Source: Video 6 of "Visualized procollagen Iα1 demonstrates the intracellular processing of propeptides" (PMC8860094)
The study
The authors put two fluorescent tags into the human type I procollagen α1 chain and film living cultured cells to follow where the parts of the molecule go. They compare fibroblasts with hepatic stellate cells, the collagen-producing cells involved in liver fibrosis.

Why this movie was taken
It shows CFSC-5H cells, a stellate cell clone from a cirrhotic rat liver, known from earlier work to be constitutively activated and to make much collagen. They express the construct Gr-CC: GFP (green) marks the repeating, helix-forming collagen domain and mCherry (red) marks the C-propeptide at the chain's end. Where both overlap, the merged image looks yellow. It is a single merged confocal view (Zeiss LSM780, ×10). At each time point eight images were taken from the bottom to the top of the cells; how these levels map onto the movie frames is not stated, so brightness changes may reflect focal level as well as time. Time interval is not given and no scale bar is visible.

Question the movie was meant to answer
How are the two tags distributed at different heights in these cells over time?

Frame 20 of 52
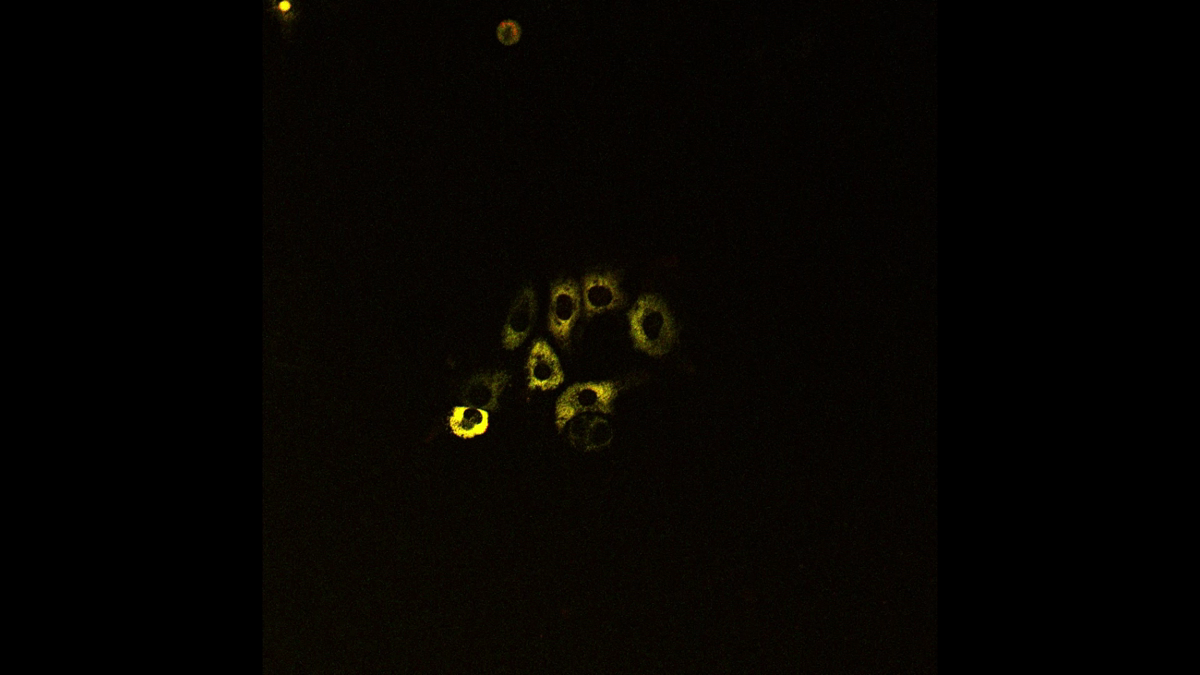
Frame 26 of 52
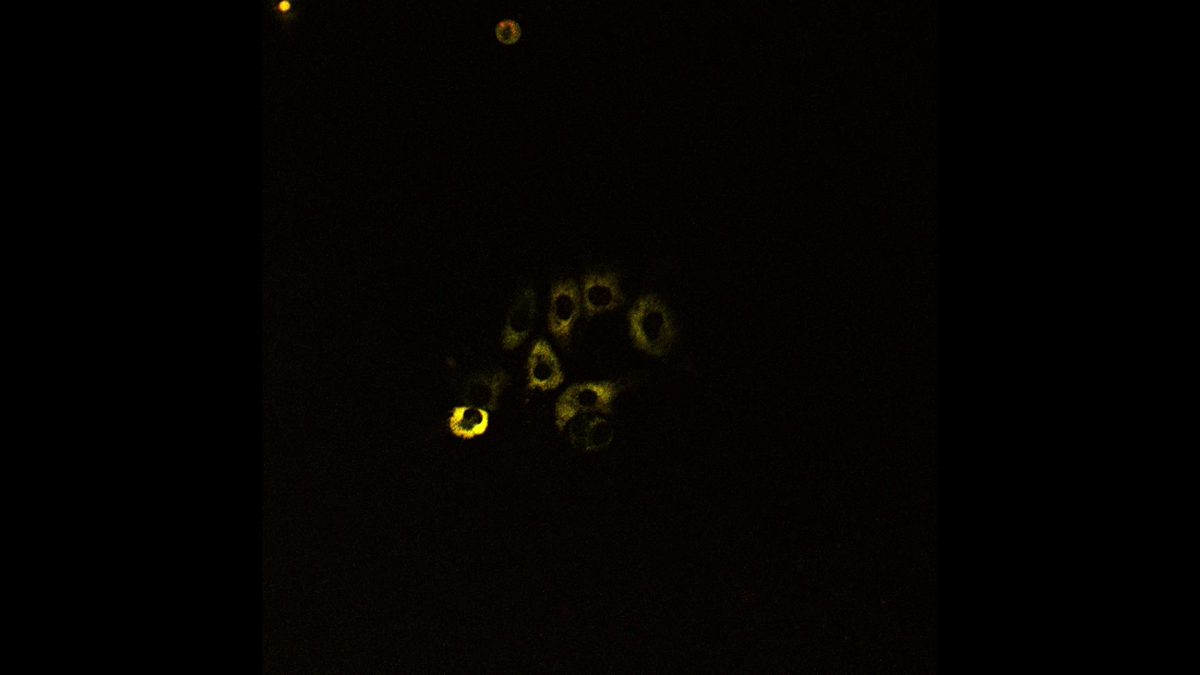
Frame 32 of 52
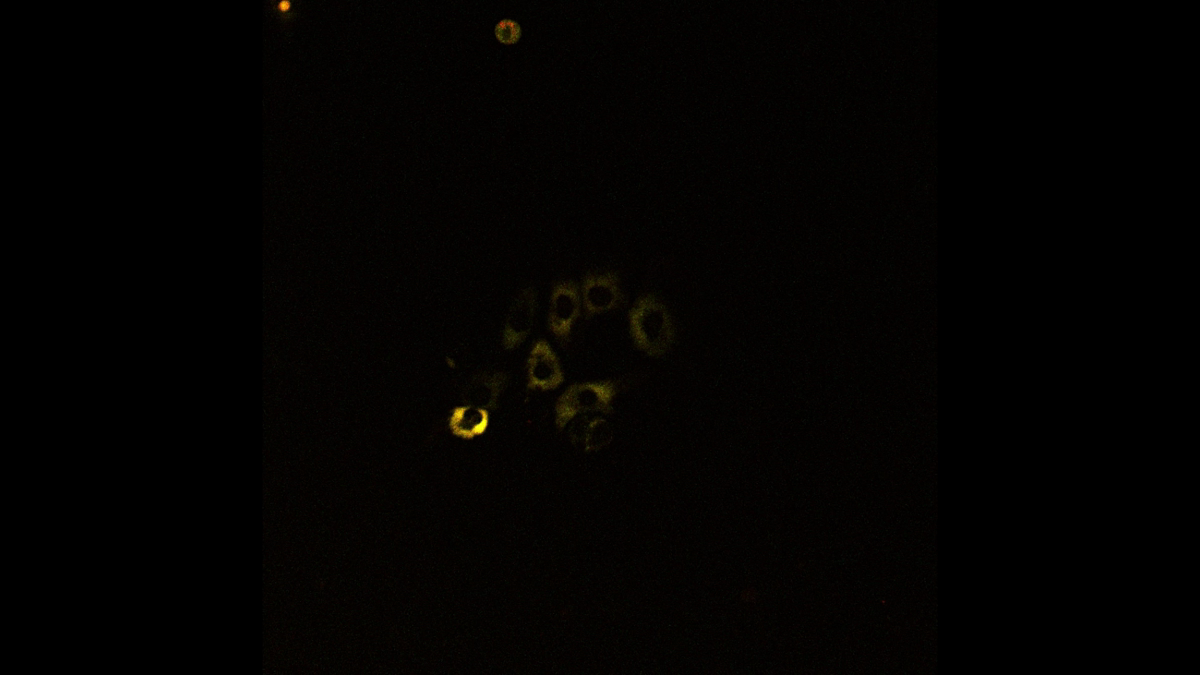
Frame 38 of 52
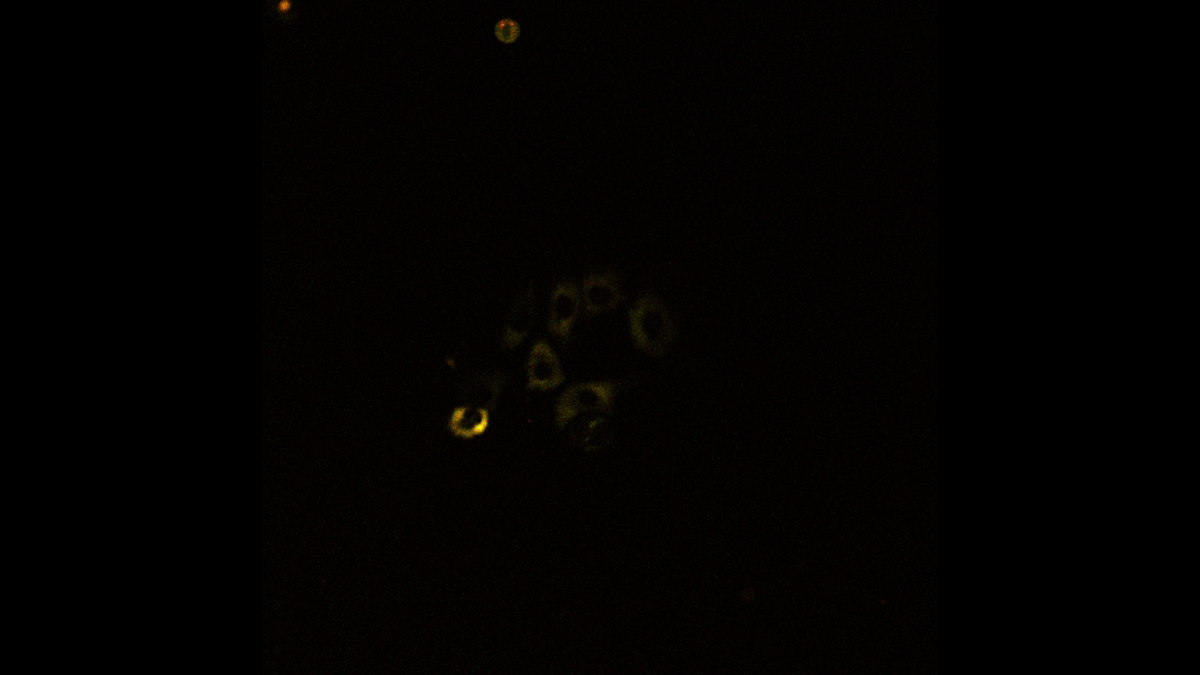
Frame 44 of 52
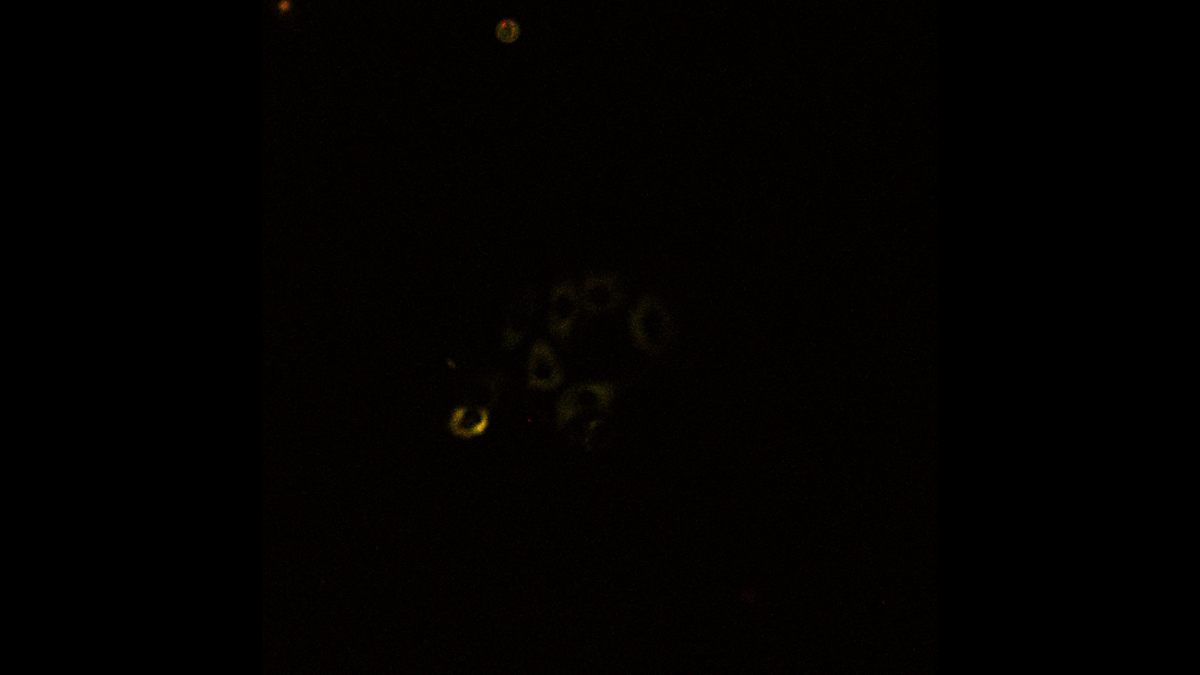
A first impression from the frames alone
Compact mCherry-rich spots inside a rounded cell that otherwise carries both tags. Seen: as this cell comes into focus, compact mCherry-rich spots stand out near one edge. One stays prominent to the last image while another weakens, and the surrounding cytoplasm carries both tags. This is the clearest separation of the tags inside one cell outline, and it is too local to come from the mCherry drift shared by all cells. Established: acid quenches GFP more than mCherry, so lysosome-like bodies can look mCherry-only with both tags still present. Inference: the spots may be degradative bodies that took up procollagen, or vesicles of cleaved C-propeptide. The cell may be dying or detached, so it may not represent the attached cells.

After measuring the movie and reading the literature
Red-rich spots in one rounded stellate cell
In one rounded, collagen-making liver cell, compact spots are much brighter in the red channel than in the green; lysosome-like bodies holding old tagged collagen would explain this, but nothing in the movie tests that, and natural red glow is a serious alternative.

First, what cannot be tested: the movie has no lysosome marker, no pH treatment and no untransfected cells. Any cause given here is inference from one cell.

Procollagen in these stellate cells carries green in its helical part and red at its tail. Attached cells look fairly evenly yellow. One rounded cell at the top edge has a red arc that resolves into two compact spots at higher focal levels. At frame 29 the spots reach red/green ratios of 2.2-2.6; the cell's median is 1.29. Over the cell's own cytoplasm, red rises by 81-92 and green by 16-23. The spots gain red without losing green. Saturation, lateral shift and focal offset do not explain them. The cell is 1 of 7 to 9 objects measured per plane, and the most uneven in each of three planes.

The movie is about nine images, each held for several frames in a single sweep. Changes in the spots are changes with height.

The leading explanation, about 45%, is degradation: acid dims GFP while mCherry persists, mCherry can be released and survive, and some procollagen normally goes to lysosomes. The authors show propeptide-rich, GFP-poor lysosomes with this construct in a fibroblast. That is the nearest known result; only the cell type and the rounded state differ.

Red self-fluorescence, about 33%, is nearly as good. Video 8 contains cells with red puncta and almost no green, though in another clone treated with TGF-beta, and these might hold mCherry remnants. Separated C-propeptide is less likely, since no processed fragment below 60 kD is reported in CFSC-5H, but one cell would be invisible in a lysate.

Evidence against a general claim: none of 4 round objects measured in Videos 5 and 7 has such spots, although one in Video 5 is weakly uneven. Two attached objects in Video 5 have an equally wide colour spread, apparently from touching cells. In the dimmest plane attached cells also lose red-green agreement. The feature repeats in 0 of 5 other movies.

Fig 6C shows this field, used to say the upper section is dark, and this cell appears to lie outside the crop. One rounded, possibly detached cell does not contradict that statement.

Conclusion: the spots are real in one cell, their cause is undecided, and the likeliest answers are already known biology or autofluorescence. Bafilomycin, a lysosome dye and untransfected round cells would decide.

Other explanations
1. Red autofluorescence added to ordinary two-tag cytoplasm: about 0.33. For: Video 8 has red-only cells (R 62-71, G 7-9 in the brightest), and the spot excess here is mostly red too. Against: that is another clone (CFSC-2G, with TGF-beta), and those cells could hold mCherry remnants; no untransfected image was found.
2. Vesicles of cleaved C-propeptide, unquenched: about 0.12. For: the paper claims red C-propeptide at the top of NIH3T3 cells, and these spots are brightest in upper planes. Against: no processed fragment below 60 kD reported in CFSC-5H, though a lysate could miss one rare cell. Untested here.
3. Optical or display artefact: about 0.05. For: compressed RGB; cluster R/G rises unevenly with height (0.89, 0.96, 1.02, 1.13, 1.03, 1.18, 1.18, 1.07, 1.45). Against: offsets do not remove the spots; in the round cell same-plane correlation is highest or nearly so.
4. Engulfed debris or a dying-cell fragment: about 0.05. For: orange debris in Video 5. Untested.

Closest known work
Nearest: PMC8860094 (source, opened in passages), Fig S9: same Gr-CC construct, more C-propeptide than GFP domain over lysosomes. Different: attached NIH3T3 cell, lysosome dye used. What is left as new: only that similar-looking spots occur in one rounded CFSC-5H cell, without a marker.

PMC6331724 (opened, passages): procollagen sent to lysosomes by FAM134B ER-phagy; different cells, no two-tag split in passages read.
PMC11864615 (opened, passages): tandem reporters become red-only in lysosomes; other cargo.
PMC3931630 (opened, passages): mCherry released from an NPC2 fusion and acid-resistant; other protein.
PMC13255678 (not opened, abstract): procollagen condensates in the ER of human stellate cells.
PMC11249248 (not opened, abstract): lipofuscin autofluorescence, relevant to rival 1.

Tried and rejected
Lateral and axial registration: do not remove the spots. Saturation: none in the cell. Time reading: unsupported; one focal sweep. Global red rise with height: present but uneven, does not make local spots.

Measurements against uniqueness: in Video 5 two attached objects have spreads of 0.68-0.76 and 0.59-0.61, as wide as this cell; from the crops they look like touching cells of different colour. The left round cell in Video 5 reaches 0.40 and 0.56, a weak version, though its R-G correlation is 0.97-0.98. Video 4 objects reach 2.07, often in crowded cells, and are not counted. So the spread measure alone is not specific to spots. It does pick out the visibly red-only cells of Video 8 (1.02-1.14). The granular round body in Video 7 is not red-rich. A bright corner object in this movie is also red overall (R/G up to 1.96), so redness is not confined to the spots' cell.

